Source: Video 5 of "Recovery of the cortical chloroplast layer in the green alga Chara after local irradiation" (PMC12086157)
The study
The authors locally irradiate internodal cells of Chara branchlets with intense blue light (450-490 nm, a few minutes) to make an area without cortical chloroplasts, called a "window", and follow the irradiated area afterwards. In these cells the cortical chloroplasts are normally stationary, in files at the cell periphery; beneath them lies the endoplasm, which normally streams and can carry some loose chloroplasts.

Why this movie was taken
It shows a window 1 day after local irradiation; no inhibitor is mentioned. Confocal microscope, living cell. Top left: chlorophyll autofluorescence of chloroplasts (red). Top right: bright field. Bottom left: merge of the two. Bottom right: scale bar (55.83 µm) and clock. There are 12 frames from 0 to 8800 ms, so about 0.8 s apart if evenly spaced. The streaming direction is not marked.

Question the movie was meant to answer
Do the endoplasm and the organelles in it move at the window at this time, and if so, in what direction, how continuously and how fast?

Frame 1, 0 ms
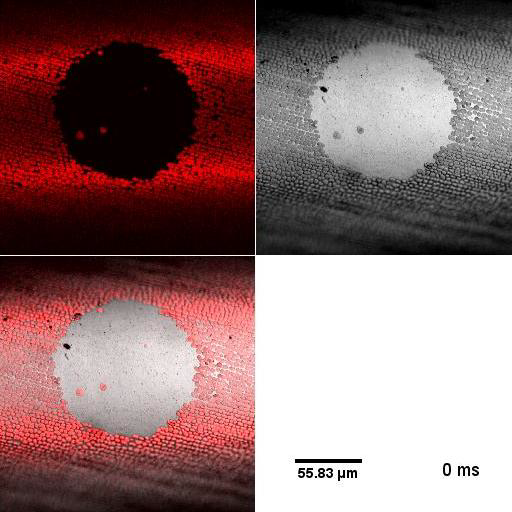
A giant Chara internodal cell is seen here at its periphery, where chloroplasts sit anchored in files in the gel-like cortex above the mobile endoplasm. In healthy characean cells, myosin-coated organelles move along polarised actin bundles attached to the inner face of these chloroplast files [PMC4493373]. They drag the endoplasm along at several tens of µm/s and up to about 100 [PMC8211606], mixing a cell too large for diffusion. In other windows made this way, blue light bleached the chloroplasts and briefly impeded streaming; the bleached chloroplasts then let go of the cortex and were carried off by the stream [PMC4493373]. The actin tracks they carried were probably lost or damaged as well. The movie tests whether organelles cross the patch a day later.

The cortex has not closed over the gap: the window is roughly 110-115 µm wide, empty of the chloroplast layer and bordered by scalloped edges of intact, fluorescent chloroplasts. Some files beside it are loosened, with gaps between chloroplasts. Within the window, two round bodies show clear chlorophyll autofluorescence and are probably loose chloroplasts; a smaller, fainter one could be loose or still held in the cortex. Many tiny unlabelled particles lie among them. A dark body near the margin lacks obvious chlorophyll signal and could be a cell inclusion or material on the wall.

One frame cannot show motion. At normal speed, an organelle would move tens of µm between frames, crossing the window in a few.

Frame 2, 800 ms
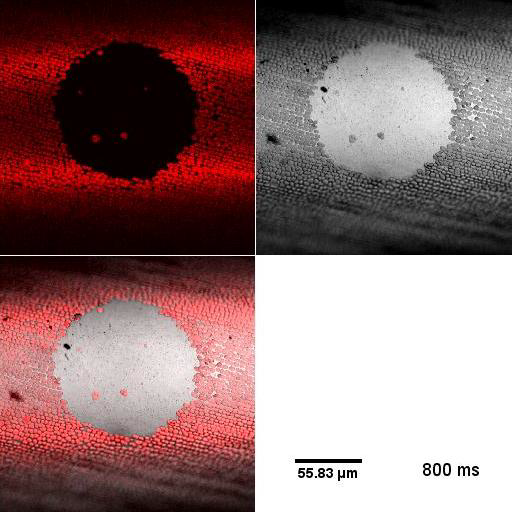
The endoplasm is moving beneath the window, carrying organelles across cortex that has no chloroplast files. The two larger loose chloroplasts have both advanced toward the margin with the loosened files, roughly parallel to the surrounding files. If they kept their identities, they covered about 13 and 18 µm, or roughly 17 and 22 µm/s, with the leading one drawing ahead. A faintly fluorescent smaller body near the upstream margin moved with them at about 17 µm/s. All are slower than the 70 to 100 µm/s reported for healthy Chara [PMC8872768, PMC8211606]. A chloroplast approaching beneath intact files beside the window probably made about 28 µm/s, so streaming outside the window may also be below that range. The file-parallel path fits myosin-driven flow, but two positions cannot distinguish regrown actin tracks within the window from passive drag by streaming outside it.

The other small, weakly fluorescent body has not moved, so it is probably held in the cortex. The dark body near the margin is also fixed. Another dark body has appeared beside the window, probably an inclusion arriving with the stream.

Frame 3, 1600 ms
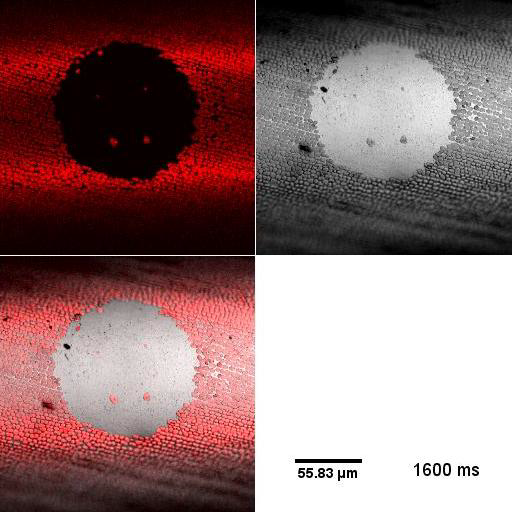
Streaming continues across the window for a second interval in the same direction, so the endoplasm is flowing steadily rather than in a single jerk. The two large loose chloroplasts advanced about 15 and 19 µm (roughly 19 and 24 µm/s), the leading one still pulling ahead. The small mobile body kept pace at about 19 µm/s, while the other small one remains fixed, which supports its being held in the cortex.

The stream has also brought another chloroplast just inside the upstream margin. Beneath the files it had probably moved at about 27 µm/s; over the step that took it into the window it made only about 11 µm/s. The dark inclusion, still approaching beneath intact files in another lane, moved about 28 µm, or 35 µm/s. Both point to slower transport where the files are missing, as expected if actin tracks there are sparse or absent and the endoplasm is partly dragged along by its surroundings. The entering chloroplast was hard to follow among the files, however, and the inclusion is a different kind of body, possibly at another depth. Its own passage into the window, if it stays in view, will be a better test because the same body can be timed on both sides.

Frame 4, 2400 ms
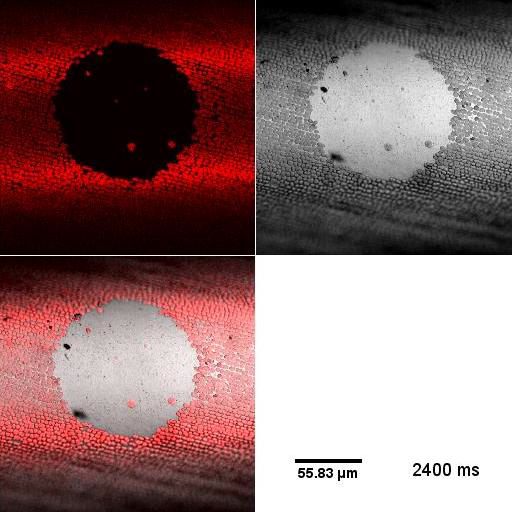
Streaming is continuous through a third interval, still in the same file-parallel direction. The newly entered chloroplast now lies clear of the upstream margin but made only about 11 µm/s for a second interval, so its slow pace since entry was not a single faulty step. It keeps moving, so the stream delivers chloroplasts without their settling visibly in the bare cortex. The trailing large chloroplast and the small mobile body each moved about 15-16 µm (19-20 µm/s). The leading chloroplast moved about 21 µm (26-27 µm/s) and is nearing the downstream margin. Its rise from about 22 µm/s could reflect closer coupling to flow driven beneath the intact files there, though a shift in depth would do the same.

The dark inclusion has crossed the upstream margin, covering about 27 µm (34 µm/s), so its entry caused no obvious slowing, unlike the chloroplast's. Missing files alone therefore do not explain the difference; depth in the endoplasm probably contributes. Most of this step still lay beneath the files, however, so its next steps inside the window are the cleaner test.

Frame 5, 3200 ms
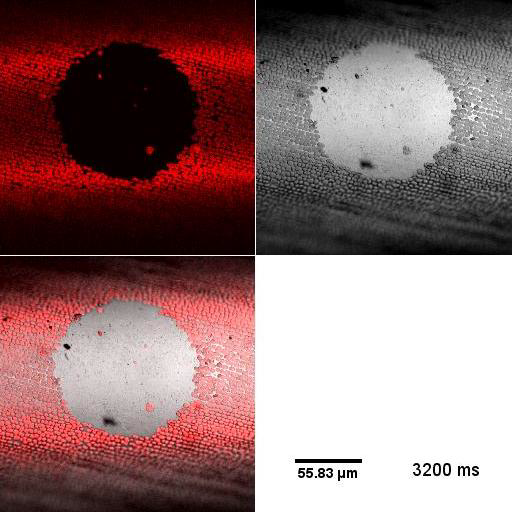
The endoplasm is still flowing steadily across the window, now carrying an organelle out as well as in. The leading chloroplast moved about 21-22 µm (27 µm/s) and reached the downstream margin, where it is slipping beneath intact files, confirming that it rides below the cortex. The trailing chloroplast and the small mobile body kept their pace of 19-20 µm/s.

The dark inclusion, now timed wholly inside the window, covered about 25-26 µm (32 µm/s), a little below its 34-35 under the files, so the bare area has so far slowed it only slightly. The chloroplast that entered earlier made about 10 µm (13 µm/s), still slow but up from 11. Another probable chloroplast, approaching beneath intact files, moved about 29 µm (37 µm/s) if it is the same body.

This range suggests layered flow: the blurred inclusion is probably deeper, while the sharper, slower bodies may lie near stationary cortex with few working actin tracks, dragged by surrounding endoplasm. Sideways position could also matter. The approaching chloroplast offers a same-organelle test.

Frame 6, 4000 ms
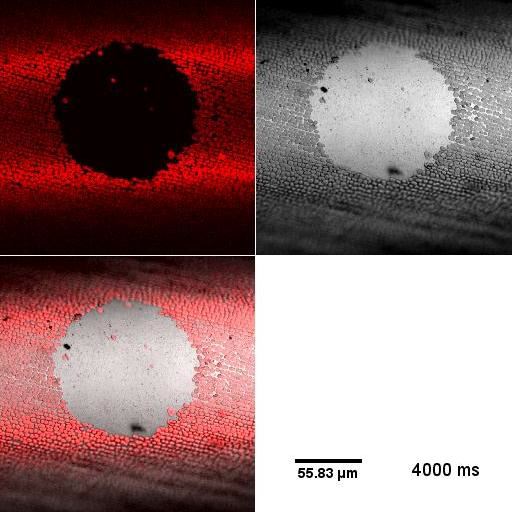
Endoplasmic streaming has now continued through five intervals in the same direction, and the cell is bringing another chloroplast into the window. The approaching chloroplast has just crossed the upstream margin, advancing about 18 µm (23 µm/s) against roughly 37 µm/s beneath the files. If it is the same organelle, it slowed on entry, as its predecessor had, which is expected if such bodies leave working actin tracks for cortex where they are sparse. A change in depth remains possible.

The trailing chloroplast shows the opposite near the downstream margin, rising from about 19 to 23 µm/s as the leading one did earlier. The leading chloroplast now travels beneath intact files at about 26 µm/s. The earlier-entered chloroplast is also gaining, from 11 through 13 to 14-15 µm/s, and it is still well short of the exit. Together these favour weaker propulsion just after entry, with recovery that begins inside the window and not only at its far edge.

The dark inclusion has slowed further, to about 30 µm/s. Inertia is negligible at this scale, so viscous drag from the surrounding, probably deeper, stream must be carrying it. The small mobile body moved at about 17 µm/s.

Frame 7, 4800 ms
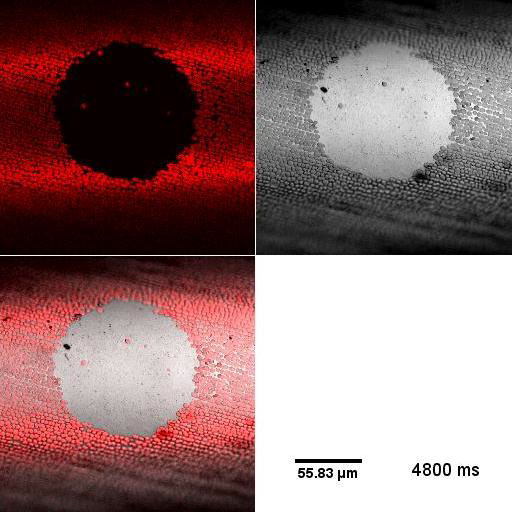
The endoplasm keeps flowing in the same direction through a sixth interval, and the bare cortex now shows as a mild brake even on the dark inclusion. It covered about 23 µm (29 µm/s) and has reached the downstream margin, where it begins to pass beneath intact files. Over its whole crossing it has slowed step by step from about 34 to 29 µm/s. Greater depth probably softens the effect, though a changing depth or lane could also slow it.

The same-organelle test points the same way. The newest chloroplast slowed further, from about 23 to 20-21 µm/s, after roughly 37 under the files. It has joined the pace of the small mobile body (19 µm/s), while the earlier-entered chloroplast holds its gain at 15. Another chloroplast, grazing the window's edge on the cell's flank, also dropped, from about 30 to 23 µm/s. Such sustained but reduced speeds fit endoplasm dragged by its surroundings, or driven by sparse regrown actin; motion alone cannot separate these. The trailing chloroplast has left the window, so nothing that was moving has stalled there.

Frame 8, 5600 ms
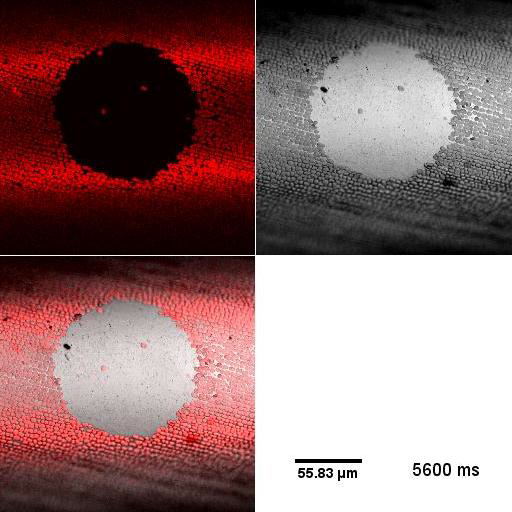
The endoplasm keeps streaming across the window through a seventh interval, in the same file-parallel direction and without a pause. The earlier-entered chloroplast now overlaps the small body held in the cortex, having moved about 14 µm (17 µm/s) to reach it. It has not visibly been stopped and is still gaining speed, so it probably slides past at a slightly different depth; the next position will show whether it snags.

The newest chloroplast covered about 17 µm (21 µm/s), so its slowing after entry has not continued. The small mobile body is moving at the same pace (21 µm/s) and is about to reach the downstream margin. A sustained pace fits a stable local flow, whether dragged or weakly driven. The chloroplast at the flank has passed back beneath files and is recovering, at about 27 µm/s after 23. The dark inclusion, now beneath intact files, made about 30 µm/s against 29, at most a slight recovery and within tracking error.

A bright, elongated chlorophyll signal has appeared upstream, probably another loose chloroplast or pair approaching.

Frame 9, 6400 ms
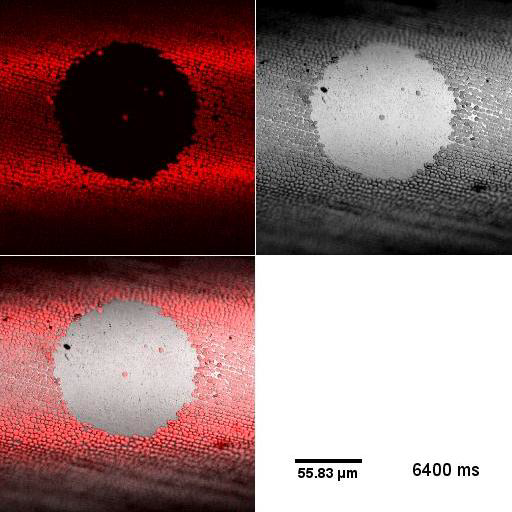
Endoplasmic streaming continues without a pause, and the chloroplasts inside the window are now gaining speed before they reach its far side. The newest chloroplast, near mid-window, made about 23 µm/s after 21, and the earlier-entered one about 20 µm/s, nearly double its 11 on entry. The latter did not snag: it has separated from the cortex-held body, which stayed in place. Recovery under bare cortex in two bodies at different stages suggests that flow strengthens across the window, though the newest one's gain is close to tracking error.

The dark inclusion gives only weak support for recovery after exit. Beneath the intact files it covered about 25 µm (31 µm/s), up from 29 but short of its 34-35 before entry, so a change of lane or depth could still account for it. The small mobile body has passed the downstream margin at about 22 µm/s and is just detectable beneath the files.

The elongated chlorophyll signal upstream, if it is the same body, advanced about 28 µm (35-36 µm/s) to the margin. That nearly matches the previous arrival beneath intact files and offers a repeat of the entry test.

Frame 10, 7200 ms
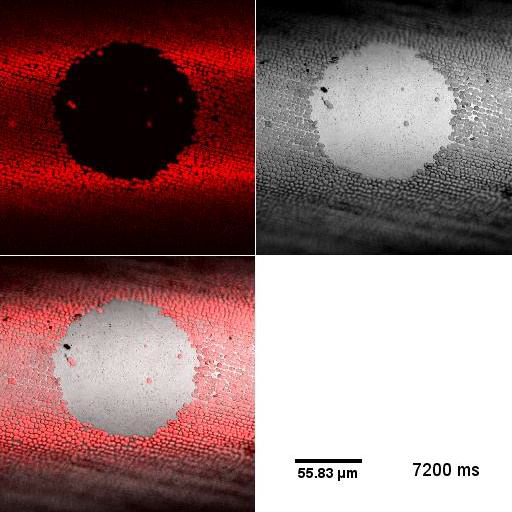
The endoplasm streams on without a pause, and the repeat entry test gives the same answer as before. The latest arrival, which made about 35-36 µm/s beneath intact files, covered roughly 19 µm (24 µm/s) as it entered the window, against 37 to 23 for its predecessor. Its elongated, two-lobed chlorophyll signal suggests a dividing chloroplast or two stuck together. Slowing on entry therefore looks like a property of the window.

The predecessor, now past mid-window, reached about 26 µm/s and has been recovering for three intervals. The slower chloroplast nearing the downstream margin reached 21 µm/s, having climbed in nearly every step since its 11 on entry, so two bodies in different lanes show the same course. Purely passive drag from the margins should make flow slowest near the centre, so recovery this early suggests either some working actin tracks in the window or drift into a faster layer.

The dark inclusion is leaving the view, so its speed is no longer reliable. Another probable chloroplast has appeared upstream.

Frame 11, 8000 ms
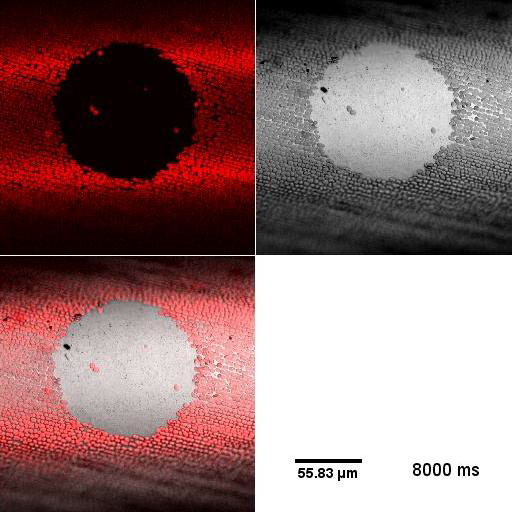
The endoplasm still streams without a break, and the predecessor chloroplast has sped up again as it nears the downstream margin, to about 23 µm (29 µm/s). Its whole crossing now reads as an abrupt drop on entry, from about 37 to 20-21 µm/s, then a gradual climb while still under bare cortex. The two-lobed chloroplast is repeating the early part: about 19 µm (24 µm/s), with no clear recovery yet. Its lobes moved together, so they are physically joined or stuck.

A gradual climb, seen also in the slower chloroplast, fits sparse actin tracks that improve toward the exit, or a slow drift into a faster layer; these speeds cannot separate them. Flow dragged only from the margins should slow and recover more symmetrically.

The upstream chloroplast covered about 31 µm (39 µm/s) beneath intact files and has reached the margin, another arrival at nearly the same speed. The slower chloroplast has reached the downstream margin and is slipping among its chloroplasts, its pace down from 21 to about 17 µm/s, so the loosened files there did not speed it up. The cortex-held body is still fixed, so the cortex itself remains stationary.

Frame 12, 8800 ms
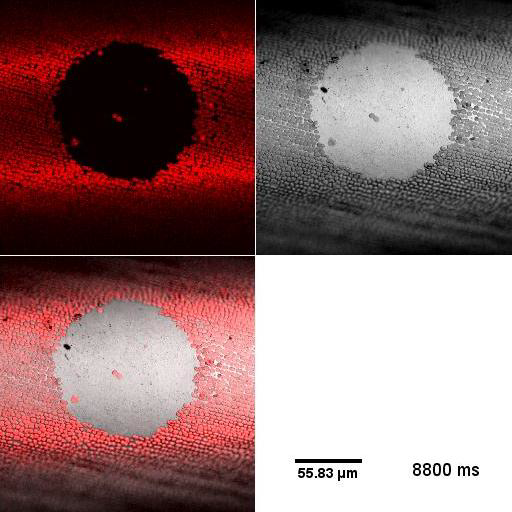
The endoplasm carries organelles across the window to the end of the movie, in one file-parallel direction with no pause or reversal. The predecessor chloroplast passed the downstream margin at about 29 µm/s without regaining the 37 it had upstream. The slower chloroplast, now beneath the loosened files, made only about 15-16 µm/s, so those files may drive flow less well, at least in its lane.

The third arrival slowed from about 39 to 29 µm/s, though part of that step lay beneath files. The two-lobed chloroplast, approaching mid-window, stayed at about 25 µm/s and turned closer to the stream's direction, possibly rotated by shear. It has not yet climbed, but it is only now reaching the region where its predecessor did. Over the whole movie, the tiny particles show the same pattern as the large bodies: they move faster toward the downstream side, from about 22 to 31 µm/s in the middle lanes and from 15 to 20-22 in the slower lanes near the cell's flank.

One day after irradiation, then, transport here is continuous but mostly slowed: tracked bodies make roughly 11-34 µm/s in the window, against 35-39 for the larger ones approaching its middle lanes. Whether sparse regrown actin or drag from surrounding flow sustains it would need actin labelling.

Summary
Chara internodal cells mix their contents by streaming: myosin-coated organelles move along actin bundles beneath the fixed chloroplast files and drag the endoplasm with them [PMC4493373]. Here the files are missing from a window about 110-115 µm wide, whose margins do not change in 9 s. The endoplasm nevertheless carries loose chloroplasts, a dark inclusion and many tiny particles across throughout. Two chloroplasts already inside at 0 ms reach or pass the downstream margin by 3200-4800 ms. One chloroplast enters by 1600 ms, dropping from about 27 to 11 µm/s, then climbs to 21 by 7200 ms. Another enters around 4000 ms, falls from about 37 to 20-21, climbs to 29 and exits by 8800 ms. Two later arrivals also slow on entry. The inclusion, probably deeper, slows only from about 35 to 29 µm/s and regains about 31. The bare area therefore probably propels flow weakly, through sparse actin or drag from surrounding endoplasm; depth and lane differences add to the spread.

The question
Yes, the endoplasm and its organelles move at the window one day after irradiation. All tracked mobile bodies travel one way, roughly parallel to the files and toward the side where these are loosened. Motion continues through all 11 intervals without a visible pause or reversal, although brief stops under 0.8 s could be missed. Tracked bodies move at about 11-34 µm/s within the window, and tiny particles mostly at 14-31. Larger bodies approaching the middle lanes make 34-39 beneath the files upstream; blurred, probably deep bodies beside the window make only 21-26. Frames 0-2400 ms and 4800-6400 ms show the transport best; 800-2400, 3200-4800 and 6400-8800 ms show slowing on entry. The movie answers direction and continuity clearly, but speed only partly: few large bodies, unknown depth and no record of this cell before irradiation. In companion movies of other cells, by their own clocks and scale bars, sharp bodies in an unirradiated cell move at about 120 µm/s and blurred ones at 40-70. One hour after irradiation, loose chloroplasts pass beneath bleached but still attached ones at about 5-24. That places this window between the two, but the cells differ and temperature is unknown.

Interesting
1. Chloroplasts slow on entry, and at least two regained speed before leaving the bare cortex; the tiny particles also move faster toward the downstream side. Regrown actin may be sparse and uneven, or organelles may sink into a faster layer. Slow flow near the surface must be balanced by flow that is thicker, deeper or diverted around the window. I am fairly sure of the slowing and the downstream gain, much less of their cause. Actin labelling with particle tracking at several depths would test this, as would windows of different sizes.

2. A two-lobed chloroplast entered around 7200 ms and stayed joined while turning slightly in the flow. It could be dividing after detachment, or two chloroplasts adhering. Joined movement is clear; the turn is small and the cause open. Following it longer and imaging its envelope or division ring would decide. Counting loose chloroplasts before and after irradiation would show whether the treatment releases them; in other windows, bleached chloroplasts detach and join the stream [PMC4493373].

3. A small, weakly fluorescent body stayed fixed in the window throughout, even as a chloroplast passed over or under it (5600-6400 ms). It could be a remnant or damaged chloroplast still anchored in the cortex. Its immobility is certain, its identity a guess. Chlorophyll spectra, electron microscopy and imaging over days would show whether it degrades, recovers or divides.

